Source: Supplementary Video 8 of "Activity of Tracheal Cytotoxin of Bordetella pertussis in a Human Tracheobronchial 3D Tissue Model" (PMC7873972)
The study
The authors grow human airway mucosa models from primary tracheobronchial epithelial cells and fibroblasts on a porcine small intestinal submucosa scaffold, at an air-liquid interface until beating cilia appear. They then test what tracheal cytotoxin (TCT, a peptidoglycan fragment released by B. pertussis) and lipopolysaccharide (LPS, from E. coli) do to the tissue.

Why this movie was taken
It belongs to a set filmed before and 24 h after mock, TCT, LPS or combined treatment. This one is the combined treatment: 3 µM TCT plus 100 ng/ml LPS on the apical side for 24 h. It is a single-panel, unlabelled, greyscale transmitted-light view of the living model, pinned in a dish, submerged in medium at 37°C, and filmed with a 40× water-immersion objective. No fluorescent marker is used. Recorded for 10 s at 100 frames per second, 640 × 480 pixels; no scale bar or clock. The paper does not say what the small dark dots in the frames are.

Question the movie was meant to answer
After 24 h with both toxins, where, if anywhere, are cilia beating, how do they move, and what does the tissue surface look like?

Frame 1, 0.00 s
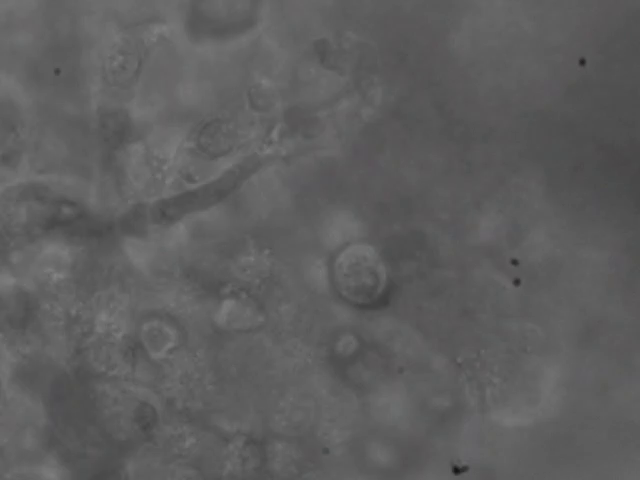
This is a rebuilt human airway lining: an epithelium grown from tracheobronchial cells over fibroblasts in a collagen-rich scaffold. In a healthy lining, multiciliated cells beat in coordinated strokes, each axoneme bent by ATP-driven dynein, and sweep along the mucus that secretory cells release, while basal cells replace losses. Here the tissue has had TCT and LPS on its apical side for 24 h. In hamster trachea, the two act together on non-ciliated secretory cells, which make IL-1 and nitric oxide; the nitric oxide is thought to injure their ciliated neighbours, which are then shed. The movie asks whether cilia still beat in the human tissue.

The surface now looks uneven and disrupted rather than like a flat, tightly packed sheet, though unlabelled contrast comes only from refraction and much of the tissue lies out of focus. A rounded cell with a sharp rim and granular contents stands out near the centre, and smaller rounded bodies lie around it; these are probably cells loosening or being extruded. A long, dark band between cells could be a fold, a crevice or a strand of mucus. Granular patches may be ciliated surfaces, vesicles or debris. No ciliary tuft is clearly resolved, and one still frame cannot show beating. Without the pre-treatment view, the damage cannot be pinned on the toxins.

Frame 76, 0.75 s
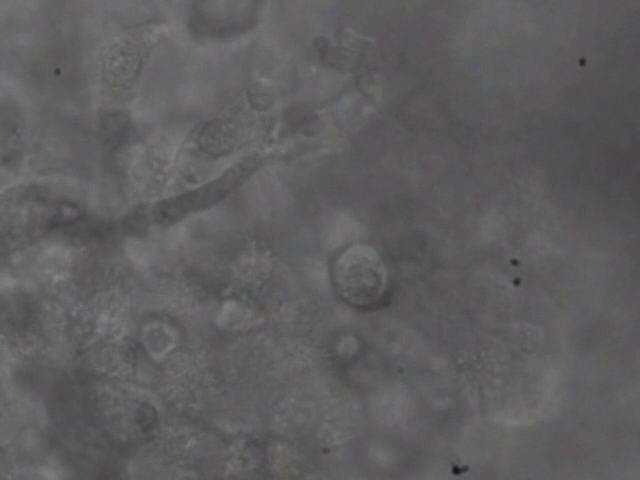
Cilia are still beating in this treated tissue, but in separate patches. Beside a pale curved rim, far below the large rounded cell, slender projections switch between dots and short streaks about five or six times a second. A faint small ring above that rim opens and closes about eleven times a second. Patches at such different rates cannot be one vibration of the dish, so these are most simply cilia on different cells, each driven by its own dynein motors.

The tissue above the dark band swings as one piece about 8.5 times a second, about six swings here. Its far end moves by roughly one-fifteenth of the rounded cell's width, and the part next to the band moves less, so it is probably a loose flap hinged near the band and pushed by beating cilia. The rounded cell keeps its place and outline, apart from a faint, irregular tremor shared with the whole field. No material is carried across the surface. The dark dots stay fixed while the tissue shifts, so they are on the optics and cannot report flow.

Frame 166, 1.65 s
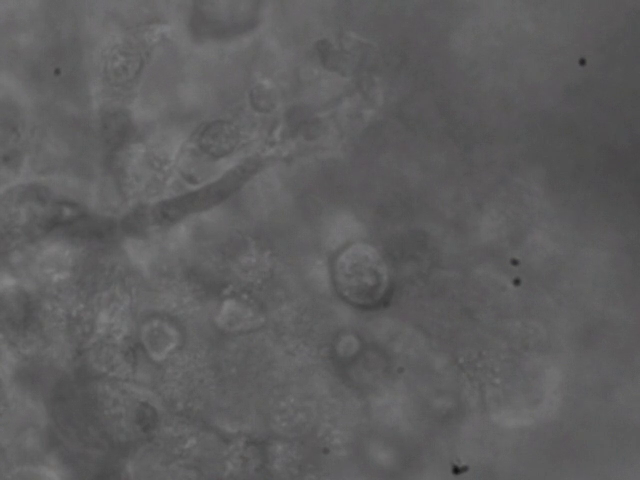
Beating continues without a pause, and each patch keeps its own rhythm. Over 0.9 s the projections beside the pale curved rim complete about five cycles, while the small ring above them completes about ten. Healthy neighbouring cilia tend to share a rate and pass the stroke along as a wave; here the patches run at different rates, so they are not coordinated with one another.

The pale area just below the rounded cell, beside the small round body, also flickers at 8.5 per second, with the sharp, uneven waveform expected of a ciliary stroke rather than a smooth sway. The shadow beside the small body, which deepens, fades and deepens again, lies at its edge and probably darkens as out-of-focus cilia pass. The flap above the dark band swings at exactly this rate, so one ciliary tuft may drive both, though no link between them is visible. The rounded cell, the small body and the granular patches hold their positions relative to one another, and none detaches.

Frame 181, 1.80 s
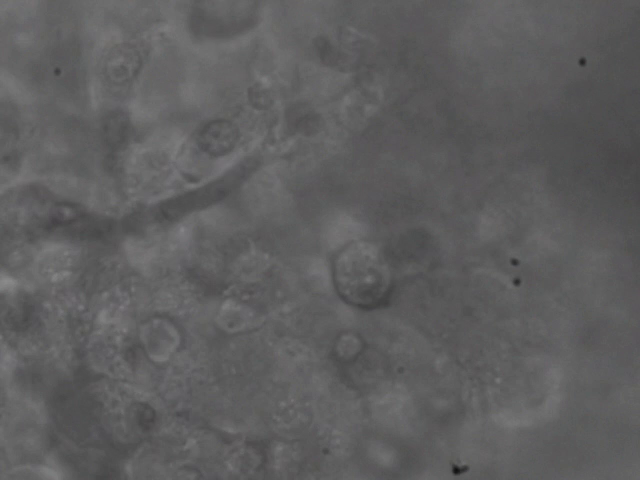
Some projections in this field stand still while others beat. The short, fine ones in the granular patch between the dark band and the pale, angular cell keep their position and direction, and show no rhythm of their own beyond the tremor shared by the whole field. They could be stalled cilia, microvilli or surface debris. Over the same 0.15 s, the flap above the band completes just over one swing and the pale area below the rounded cell just over one beat.

The tissue also begins to pass through focus, which halves the contrast of some beating patches without stopping them. The body above the dark band comes into clearer view: its smooth rim encloses several small spots and it lies within a larger, fainter outline. This looks more like a nucleus with nucleoli inside a cell, so my earlier reading of all the small rounded bodies as loosening cells was too broad. The large granular cell stays in place.

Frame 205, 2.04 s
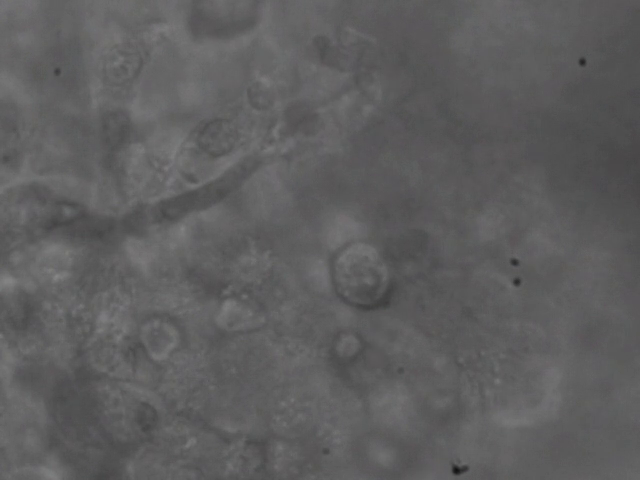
The flap above the dark band keeps swinging, about two cycles in 0.24 s, and the pale area below the rounded cell keeps beating at the same rate. The projections beside the pale curved rim give only about half their earlier signal. That is probably because they lie out of focus for much of this interval, since it happens to several patches together.

The whole tissue stays at a different depth until about 1.96 s and then returns over some 60-80 ms. As it does so, the probable nucleus above the band loses its crisp rim and distinct inner spots, while the large rounded cell brightens and its dark edge softens. Cells this far apart would hardly remodel in step so fast, and this single, field-wide shift is unlike the local, repeating movements of the beating patches. It was probably a movement of the stage, dish or focus. The fine projections near the pale, angular cell sharpen and blur with this shift but do not beat.

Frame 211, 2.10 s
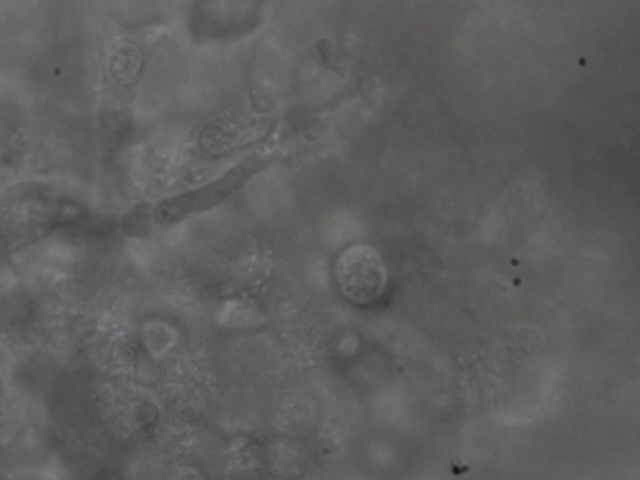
Two movements overlap in the epithelium here. The flap above the dark band makes about half of one swing in these 60 ms, the continuation of its 8.5-per-second rhythm. At the same time the whole tissue passes smoothly through focus, so different optical slices of the same cells come into view. The large rounded cell loses its broad dark rim and shows a narrower oval with finer granules, while the small body below it fades; both stay in place, so neither is shrinking or leaving.

The oval body farthest along the upper tissue now shows a clear rim around inner spots, like the probable nucleus above the dark band, suggesting that cells there remain intact enough to keep nuclei. The dark band gains crisp edges, a faint cross-line and a granular inclusion. That makes a loose mucus strand less likely; it is probably a narrow cell or a cleft holding material. Fine dots sharpen beside the ring-shaped cell, probably ciliary tips seen end-on, since that patch has its own slow beat, but 60 ms is too short to show it.

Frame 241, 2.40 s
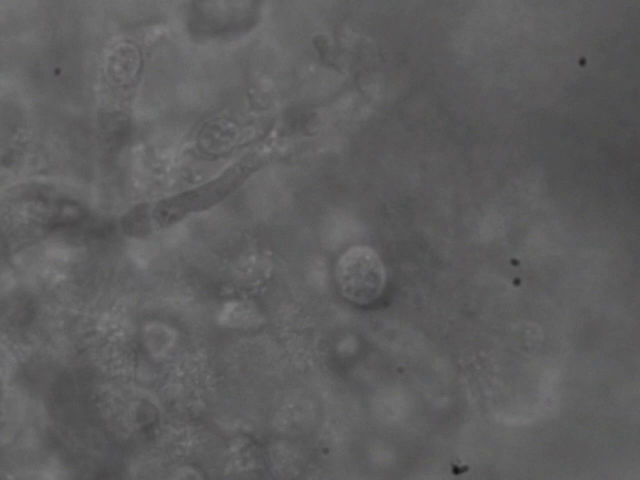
The fine dots beside the ring-shaped cell are a beating patch, probably cilia seen end-on. They shuffle together at about 4.4 cycles per second, little more than one cycle in this 0.3 s, with each dot moving only a short way. The projections beside the pale curved rim complete about one and a half cycles at the new depth and have regained their contrast, which confirms that they were only out of focus before. The projections near the pale, angular cell still show no beat.

Four or five beats a second is slow: isolated bronchial cells brushed from people without chronic obstructive lung disease averaged about 11 per second [PMC8469815]. The small ring, at about eleven per second, is close to that figure, so the slowing is not uniform and probably reflects the state of each cell. The large rounded cell keeps its oval outline and place. Its inner dark spots become slightly clearer but do not stream or jostle, so they are probably granules or vesicles held in a structured cytoplasm.

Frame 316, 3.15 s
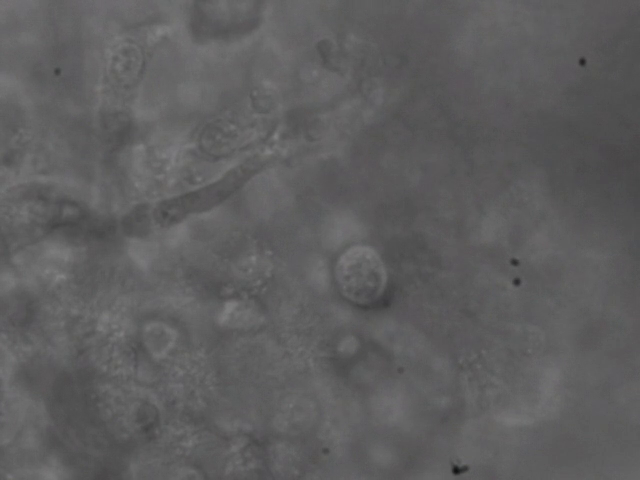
The beating patches hold steady rates over 0.75 s: about three cycles beside the ring-shaped cell, four beside the pale curved rim, six in the pale area below the rounded cell and eight or nine in the small ring. Rates this steady, and this different between neighbours, suggest that each ciliated cell still has ATP and working dynein but that the cells no longer pull each other into step. The projections near the pale, angular cell remain still.

The flap above the band swings throughout, carrying the probable nuclei and the small round body near its far end in and out of clear view. Its far end moves about twice as far as the nucleus and almost three times as far as the tissue at the band, as expected of a sheet attached along one side and free at the other. The large rounded cell shares only the field's faint tremor, and the inclusion in the dark band stays put. No cell is shed and nothing is carried along the surface, so beating here is not producing visible transport.

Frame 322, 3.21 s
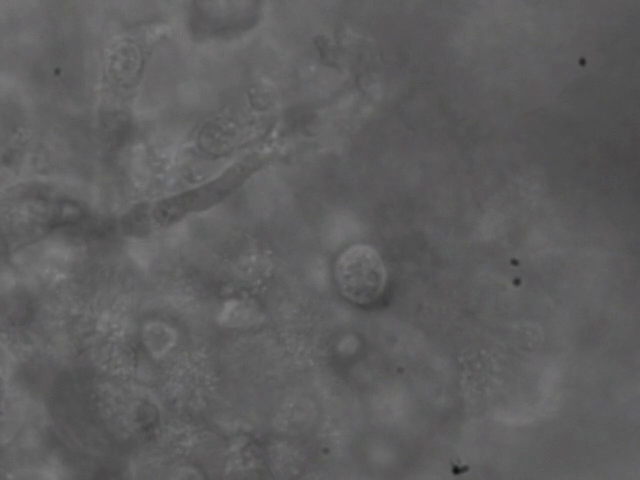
This 60 ms catches half of one swing of the flap: the tissue at the far end of the dark band moves away from the large rounded cell, which hardly moves, while the nearby probable nucleus shifts about half as far and keeps its rim and inner spots. The displacement falls off toward the band, so the flap bends about an attachment there. Because it repeats about every 117 ms, a rhythmic push is needed, and cilia beating at the same rate close by are the likeliest source.

Cilia move in the same moment beside the pale curved rim. The projections there change from streaks into a cluster of separate dots, as shafts would when they rise from lying nearly flat to standing end-on. Above the rim, the small ring changes from an open hook into a closed loop with bright points inside, a different phase of its own faster cycle. These are local strokes rather than a new optical slice, because the rim between them keeps its sharpness.

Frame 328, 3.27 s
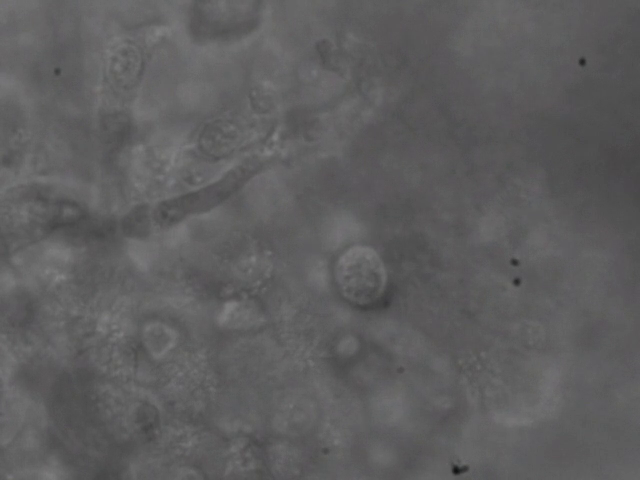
The flap swings back. In these 60 ms the tissue beyond the band's far end returns toward the large rounded cell, so its dark smudge seems to fade while a faint curved edge emerges. This is the second half of the swing just seen, which makes one full cycle in about 0.12 s; no cell is moving away or being shed. The large rounded cell keeps its outline and inner spots.

The cilia beside the pale curved rim go from a cluster of dots toward streaks as they begin to lie over again, about a third of their slower cycle. The small ring above the rim partly opens and closes once more within the same time. The two lie close together, yet the ring has gone through more of its cycle, so neighbouring ciliated cells are not sharing a rhythm. The projections near the pale, angular cell keep their places throughout.

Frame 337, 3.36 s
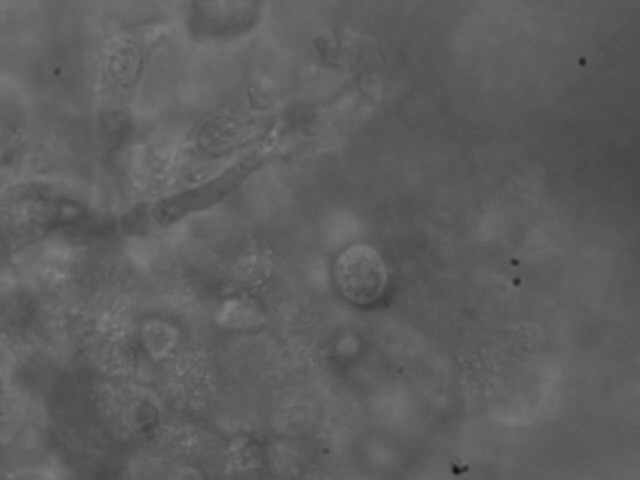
One stroke can now be followed almost continuously. Beside the pale curved rim the projections lengthen into clear, slightly fanned streaks by about 3.32 s and then start to gather into dots again. They last formed a full cluster near 3.20 s, so the cycle takes about 0.18 s, matching their rate of five or six beats per second. This is a slow but complete ciliary cycle, even though the view from above does not show which half is the power stroke. The small ring above opens and closes once in the same 90 ms.

The dark smudge beyond the band's far end returns, and the nearby probable nucleus loses some crispness and shifts with the band, as the flap starts its next swing away from the rounded cell. The return shows that nothing has left or been remodelled there. The large rounded cell's granules gain contrast but keep their arrangement, and the cluster above the pale, angular cell does not beat.

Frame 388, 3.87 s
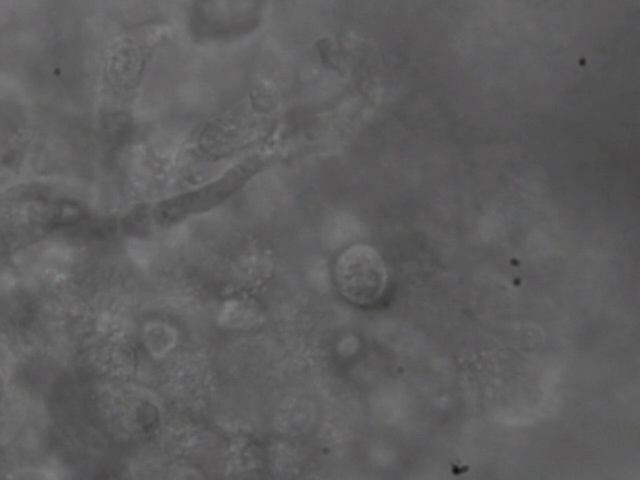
Beating continues in every patch, about six cycles at the ring and three beside the pale curved rim in 0.51 s, with no sign of slowing or of one patch pulling another into step. The flap above the dark band makes about four swings, so the probable nucleus there softens and the small round body near the far end gains a clearer rim and inner spots as different phases are caught; the small body may be a nucleus or a small cell. The projections near the pale, angular cell still keep their layout.

The large rounded cell is not part of any of this: beyond the field's faint tremor it stays in place. Its granules gain contrast but keep their pattern for half a second, without the random jostling that loose particles can show in watery, swollen cells, so its interior is probably still crowded or gelled. That does not tell us whether it is alive. No cell is shed and nothing is carried past.

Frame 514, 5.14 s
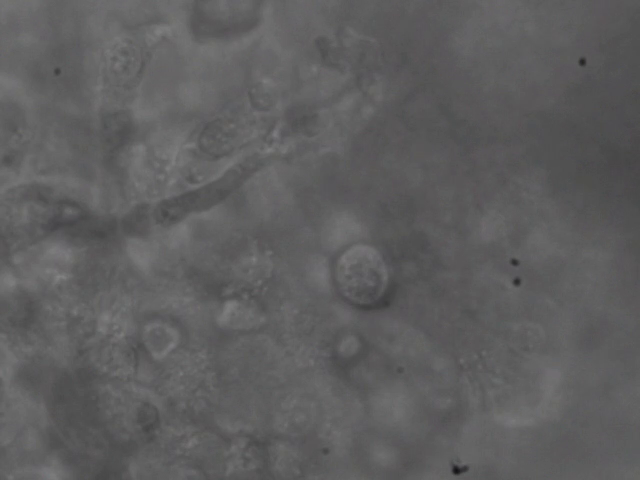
The cilia beside the pale curved rim complete about seven cycles in this 1.27 s, passing from dots to fine, fanned streaks and back each time. The streaks at the end are therefore one phase of the stroke rather than a lasting tilt. Shafts with bright tips, seen first nearly end-on and then along their length, would look exactly like this. The two halves of the patch keep slightly different rates, about 5.5 and 6.1 per second, so they drift out of step. They probably belong to two cells, or to two groups on one cell that are only loosely coupled.

The ring above them completes about fourteen cycles, and the flap above the dark band about eleven swings. The large rounded cell hardly changes place or outline, and the projections near the pale, angular cell keep their layout. The epithelium shows no shedding or directed transport, which suggests that these scattered, unsynchronised tufts are not moving material visibly across the surface.

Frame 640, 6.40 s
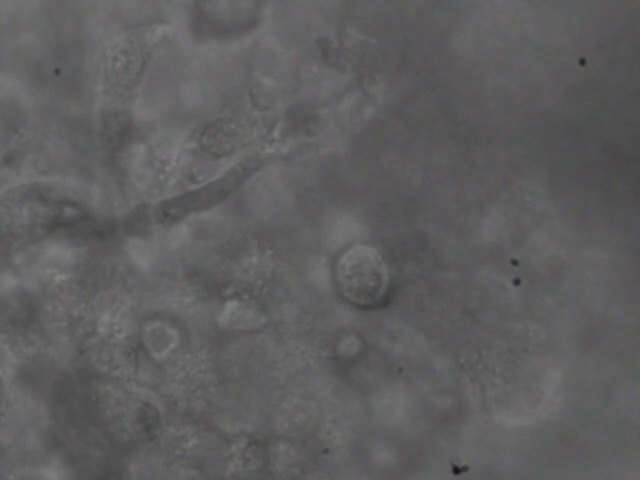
The hazy areas beyond the large rounded cell also contain beating cilia, though out of focus. The nearer one flickers at 8.5 per second, like the pale area below the rounded cell, while the one farther out runs at 11.4 per second, like the small ring above the pale curved rim. The change from one rate to the other is abrupt, as at a boundary between cells or groups of cells, where a shared vibration would spread smoothly. Cilia standing above or below the focal plane would give such a blurred but strictly timed change in shading.

Beside the curved rim, the projections continue to alternate between dots and streaks, about seven cycles in 1.26 s; the more dotted look at the end is again one phase of the stroke. The large rounded cell keeps its outline and granule pattern, and the projections near the pale, angular cell stay still. No cell is shed and nothing is carried along the surface.

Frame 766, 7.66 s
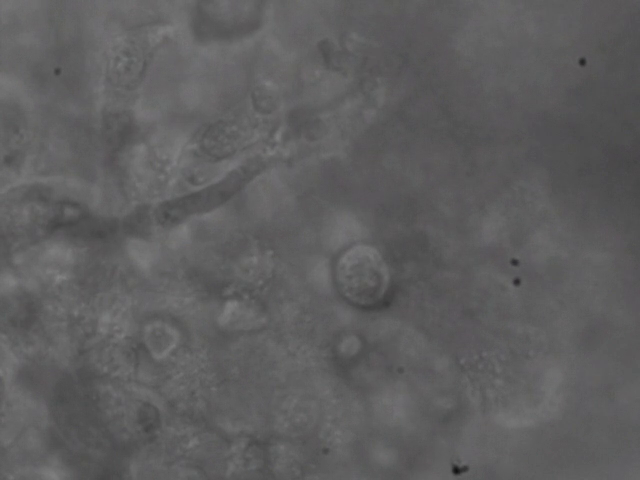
Each patch still keeps the rate it had earlier, so the beating neither tires nor recruits its still neighbours during this recording. Over 1.26 s the cilia beside the pale curved rim make about seven cycles. They look more dotted or more streaked according to the moment caught, and this needs no change of focus. The slow patch beside the ring-shaped cell makes five or six cycles.

Above the dark band the flap makes about eleven swings, so the small round body near its far end regains a closed rim and the neighbouring probable nucleus softens as they come and go. The flap stays attached along the band, and the swing does not grow, so it is not tearing loose on this timescale. The projections near the pale, angular cell keep their layout: motility here is patchy. The rounded cell's stable position over more than seven seconds means that, if it is being extruded, the process is much slower than this recording.

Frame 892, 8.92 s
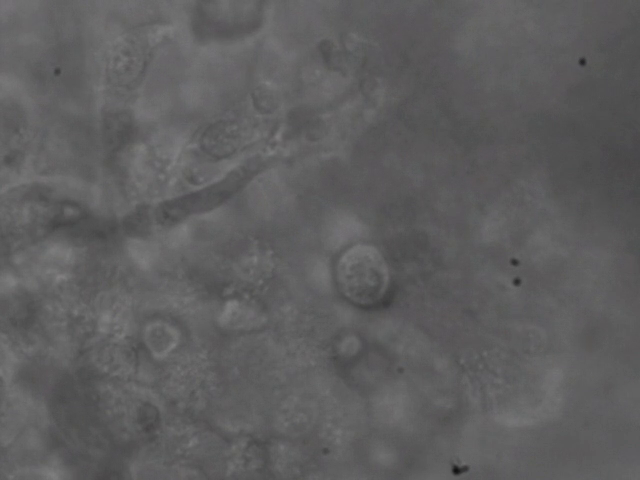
The faint small ring above the pale curved rim reappears because it is a moving structure: an arc with bright points that opens and closes 11.4 times a second, about fourteen times in this 1.26 s. It is most simply a small group of cilia, or the bent tips of a few, caught looping back on themselves. The streaked projections beside the rim are in the lying-over phase of their own, slower beat. Focus rocking would make ring and projections change at one shared rate, and they do not.

Above the dark band, the probable nucleus regains a crisper rim as the flap swings. The whole tissue has also crept slightly to one side, by about one-twentieth of the rounded cell's width since the start. All cells moved equally, so this is drift of the sample and not cells migrating. The projections near the pale, angular cell and the rounded cell's granules keep their arrangement.

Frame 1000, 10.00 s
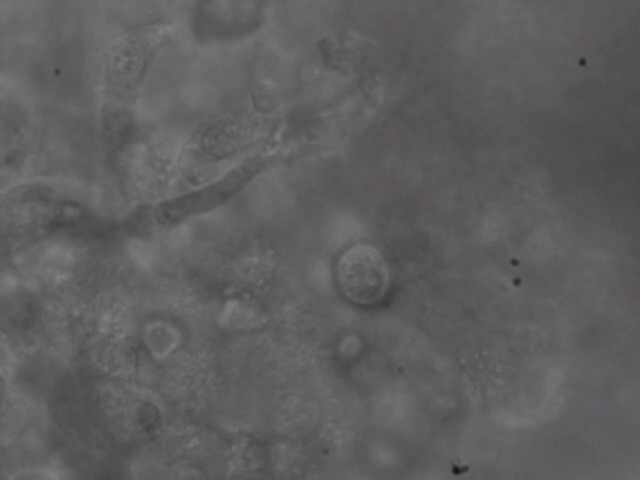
The epithelium ends the recording with its surviving cilia still beating. The projections beside the pale curved rim finish mostly dotted and the ring above them faint, each at one phase of its cycle. The flap above the dark band is still swinging, and the large rounded cell keeps its outline and granule pattern.

Over ten seconds, this uneven tissue retains nucleated cells and several separate patches of motile cilia, at about 4.4, 5.5-6.1, 8.5 and 11.4 beats per second. Some fine projections do not beat, and no cell is shed or material carried along. In the study's view of a model before the same treatment, cilia cover roughly half the field at about 11-19 per second, and in the mock-treated view after 24 h they cover about two-thirds, mostly at 12-16. Here rhythmic movement reaches about a fifth of the field, and much of that is the passive flap. Fewer and slower cilia are what damage to ciliated cells would give. However, these are single fields, so the comparison does not prove that TCT and LPS caused the loss.

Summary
Multiciliated cells of a healthy airway bend dynein-driven cilia in coordinated strokes that move the mucus released by secretory cells. In hamster trachea, TCT and LPS together make secretory cells produce nitric oxide, which is thought to injure their ciliated neighbours. After 24 h of both toxins, this human model shows an uneven, disrupted surface from the first frame: a large rounded granular cell, a dark band that is probably a narrow cell or filled cleft, and several probable nuclei. Cilia still beat, in separate patches that keep their own rates for the whole 10 s. Beside a pale curved rim, slender projections turn from streaks to dots and back in about 0.18 s (3.14–3.38 s), and a small ring above them opens and closes 11.4 times a second. The tissue above the dark band swings 8.5 times a second like a hinged flap. A field-wide shift in depth at about 1.65–2.10 s is a separate event, probably a movement of stage or focus. No cell is shed, and nothing is seen carried across the tissue.

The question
Cilia beat in scattered patches: about 4.4 per second beside the ring-shaped cell, 5.5–6.1 beside the pale curved rim, 8.5 below and beyond the rounded cell, and 11.4 in the small ring and in the haze farther out. Individual projections are resolved only beside the rim and in the ring; elsewhere cilia are inferred from cell-sized patches of strictly timed movement. Patches are not coordinated with each other, and the projections near the pale, angular cell stand still. The surface is uneven, with rounded cells, granular patches and a loosely attached flap. Rhythmic movement reaches about a fifth of this field, much of it the passive flap, against roughly half in the pre-treatment movie (about 11–19 per second) and two-thirds in the mock movie after 24 h (mostly 12–16). TCT alone left about a quarter of its field active at 6–10 per second; LPS alone about half, at 7–10. So cilia here look fewer and mostly slower than in the untreated views, but with one field per condition and much tissue out of focus this is only suggestive.

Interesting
First, neighbouring patches beat at different rates; even the two halves of the patch beside the rim differ (5.5 and 6.1). Loss of the cilia between them could remove the fluid coupling that normally synchronises cells, or each cell could be injured to a different degree. I am confident of the rates, unsure of the cause. Live calcium and ATP sensors with acetylated tubulin staining would help.

Second, the flap above the dark band and the pale area below the rounded cell move at the same 8.5 per second. One tuft may drive both, or a mucus strand may link them; confidence is moderate that cilia are the driver, since the rounded cell between them barely moves. Stopping the cilia locally, or imaging at several depths, would test it.

Third, the projections near the pale, angular cell never beat, and the large rounded cell keeps its place and granules throughout. The projections could be stalled cilia or microvilli, and the cell could be extruding slowly or already dead; confidence is low. ATP reactivation, tubulin staining, and hours-long imaging with a viability dye and caspase-3 would distinguish these.

